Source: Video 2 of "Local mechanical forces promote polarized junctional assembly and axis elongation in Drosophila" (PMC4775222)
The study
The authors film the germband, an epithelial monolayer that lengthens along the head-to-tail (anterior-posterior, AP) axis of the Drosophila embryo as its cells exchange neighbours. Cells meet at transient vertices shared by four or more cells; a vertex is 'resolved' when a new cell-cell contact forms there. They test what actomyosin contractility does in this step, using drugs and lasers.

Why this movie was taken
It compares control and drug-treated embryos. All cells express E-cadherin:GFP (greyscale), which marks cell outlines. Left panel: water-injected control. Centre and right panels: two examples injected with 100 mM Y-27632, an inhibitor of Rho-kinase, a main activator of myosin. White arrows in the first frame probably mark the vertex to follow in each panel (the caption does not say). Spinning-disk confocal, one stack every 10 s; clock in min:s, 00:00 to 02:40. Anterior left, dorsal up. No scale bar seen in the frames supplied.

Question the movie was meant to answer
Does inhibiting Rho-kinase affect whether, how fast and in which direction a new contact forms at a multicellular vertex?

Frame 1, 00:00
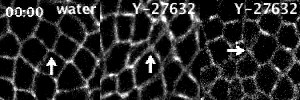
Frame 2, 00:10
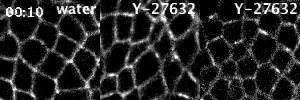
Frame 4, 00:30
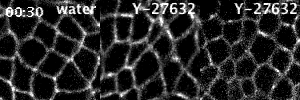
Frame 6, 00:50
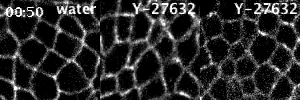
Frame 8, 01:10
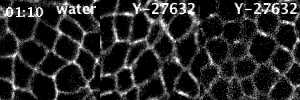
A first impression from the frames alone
A neighbouring contact of the dorsal cell collapses into a new cadherin-rich four-way vertex while the marked contact opens. Frames: at 00:00 two separate three-way vertices sit on this corner, joined by a short border between the marked dorsal cell and the cell posterior to it. The two vertices draw together through about 01:00 to 02:10. By 02:20 to 02:40 they form one very bright node with four borders leading from it. The notes do not mention this. Established knowledge: shrinkage of borders between anterior and posterior neighbours is the first half of an exchange. Inference: the dorsal cell gains a ventral neighbour at one end of a border while losing a posterior neighbour at the other. The same cell group would then be running assembly and disassembly together. The collapsing border may pull on the border it shares with the marked vertex and help extend the new contact, or the growing contact may help close it.

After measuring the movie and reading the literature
One contact closes before its neighbour opens
In one control fly embryo, a short cell border next to the marked junction closes into a bright meeting point. Half of the closing comes before the marked junction opens, and nothing measured here shows that one event drives the other.

What this movie cannot test comes first: whether one border change causes another. That needs myosin imaging, cuts and many pairs. What follows is one control embryo plus one similar case.

As the germband lengthens, borders between front and back neighbours shrink to a point where four cells meet, and a new border opens roughly at right angles. The first reader noticed both halves side by side. The pixels bear this out. The short border between the marked dorsal cell and its posterior neighbour falls from 10.6 to about 1.6 px, the floor of my fit, and a rerun agrees. It is of the class expected to shrink. The marked contact grows from about 5 to 11 px, but not in step: half the collapse is over by 00:50, while the marked contact is flat until about 01:00. A third contact opens on the same posterior cell, making three exchanges around one cell.

The node's final brightness is about what four overlapping blurred borders should give. During the collapse it is brighter than that, at this node more than at the other two measured, so some cadherin gathering is plausible. Vertex enrichment of that kind is published.

Does one event drive the other? Rates of change are uncorrelated, and the fastest collapse coincides with no growth. The posterior cell shrinks from 585 to 393 px² as the marked contact lengthens, the sign the source paper reports, but the correlation is not significant (p = 0.21) and the cell's area does not track the collapse.

A mirror-image sequence occurs in Video 1, so 1 of 3 other movies repeats it; none was seen in the DMSO control and the sham movie could not be scored. In the drug panels, 0 of 4 measured AP borders collapsed, as expected without contractility, but the sample is small and hand-picked.

Fig 1I of the paper shows stills of this collapse without comment. Its plots relate new contacts to cell areas, not neighbouring borders, and supplements 3 and 4 do not mention it. Staggered, coordinated exchanges in this tissue are already described.

I conclude that the observation is correct with its timing revised, that side-by-side assembly and disassembly is ordinary and known, and that mechanical coupling is unsupported here and untested. The one thing left is a possible ordering, collapse first, in two pairs.

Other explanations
(1) The collapse pulls the new contact open, about 0.06. For: collapse starts first in 2 of 2 pairs measured (Videos 2 and 1). Against: over 0-60 s the border shrinks at 5.3 px/min while the marked contact does not grow (-0.16 px/min); rates correlate at -0.02 at zero lag and -0.13 smoothed (p = 0.71). One of 11 lags gave r = +0.67 (30 s), with the wrong sign for a direct pull and uncorrected. Levels correlate at -0.77, as any two opposite trends would. The linking border stays at 15.5-20.5 px with no trend. Fit noise of about 0.3-1 px means weak coupling could be missed.
(2) The growing contact helps close the border, about 0.03. Half the collapse precedes growth; it could help only with the last part, after 01:20.
(3) Focus or blur artefact, about 0.03. Both ends are tracked converging, and Fig 1I stills show the same change. A 1-2 px remnant remains possible.
(4) Brightness: overlap versus cadherin recruitment. Overlap accounts for the final value; some real enrichment is plausible during mid-collapse in 1 of 3 nodes. Not separable from summed z-planes or display saturation here.

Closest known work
Nearest: PMC11756375 (opened), Linvill et al. 2025: germband cells undergo 'multiple staggered rounds' of exchanges, commonly three to four per cell. Same: one cell in several exchanges. Differs: passages read give no rate test between a collapsing and a growing contact.

PMC11658770 (opened), 2024: alternating high and low tension gives coordinated exchanges among neighbouring lateral-ectoderm cells. Differs: tissue-level tension inference.

PMC6037471 (opened), 2018: E-cadherin is enriched at vertices of contracting AP borders, tied to area oscillation and disrupted by Y-27632; adjacent borders lengthen as an AP border shrinks. Covers the bright node.

PMC4775222 (source, opened): new-contact growth goes with contraction of anterior and posterior cells.

PMC11500814 (abstract excerpt only): stable fourfold vertices in a model.

Left as new: only a possible ordering between adjoining events, in two pairs, untested.

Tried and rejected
Rate cross-correlation at lags -5 to +5 and smoothed circular-shift tests gave no consistent coupling. The first watershed leaked for several cells (posterior cell in frames 5-6), so only the constrained posterior-cell areas are used. A first Video 1 fit failed on bounds and was redone. The idea that overlap explains all the brightness was narrowed: mid-collapse values exceed it. No myosin channel, z-planes or laser cut are available for this embryo, so mechanism was not tested.

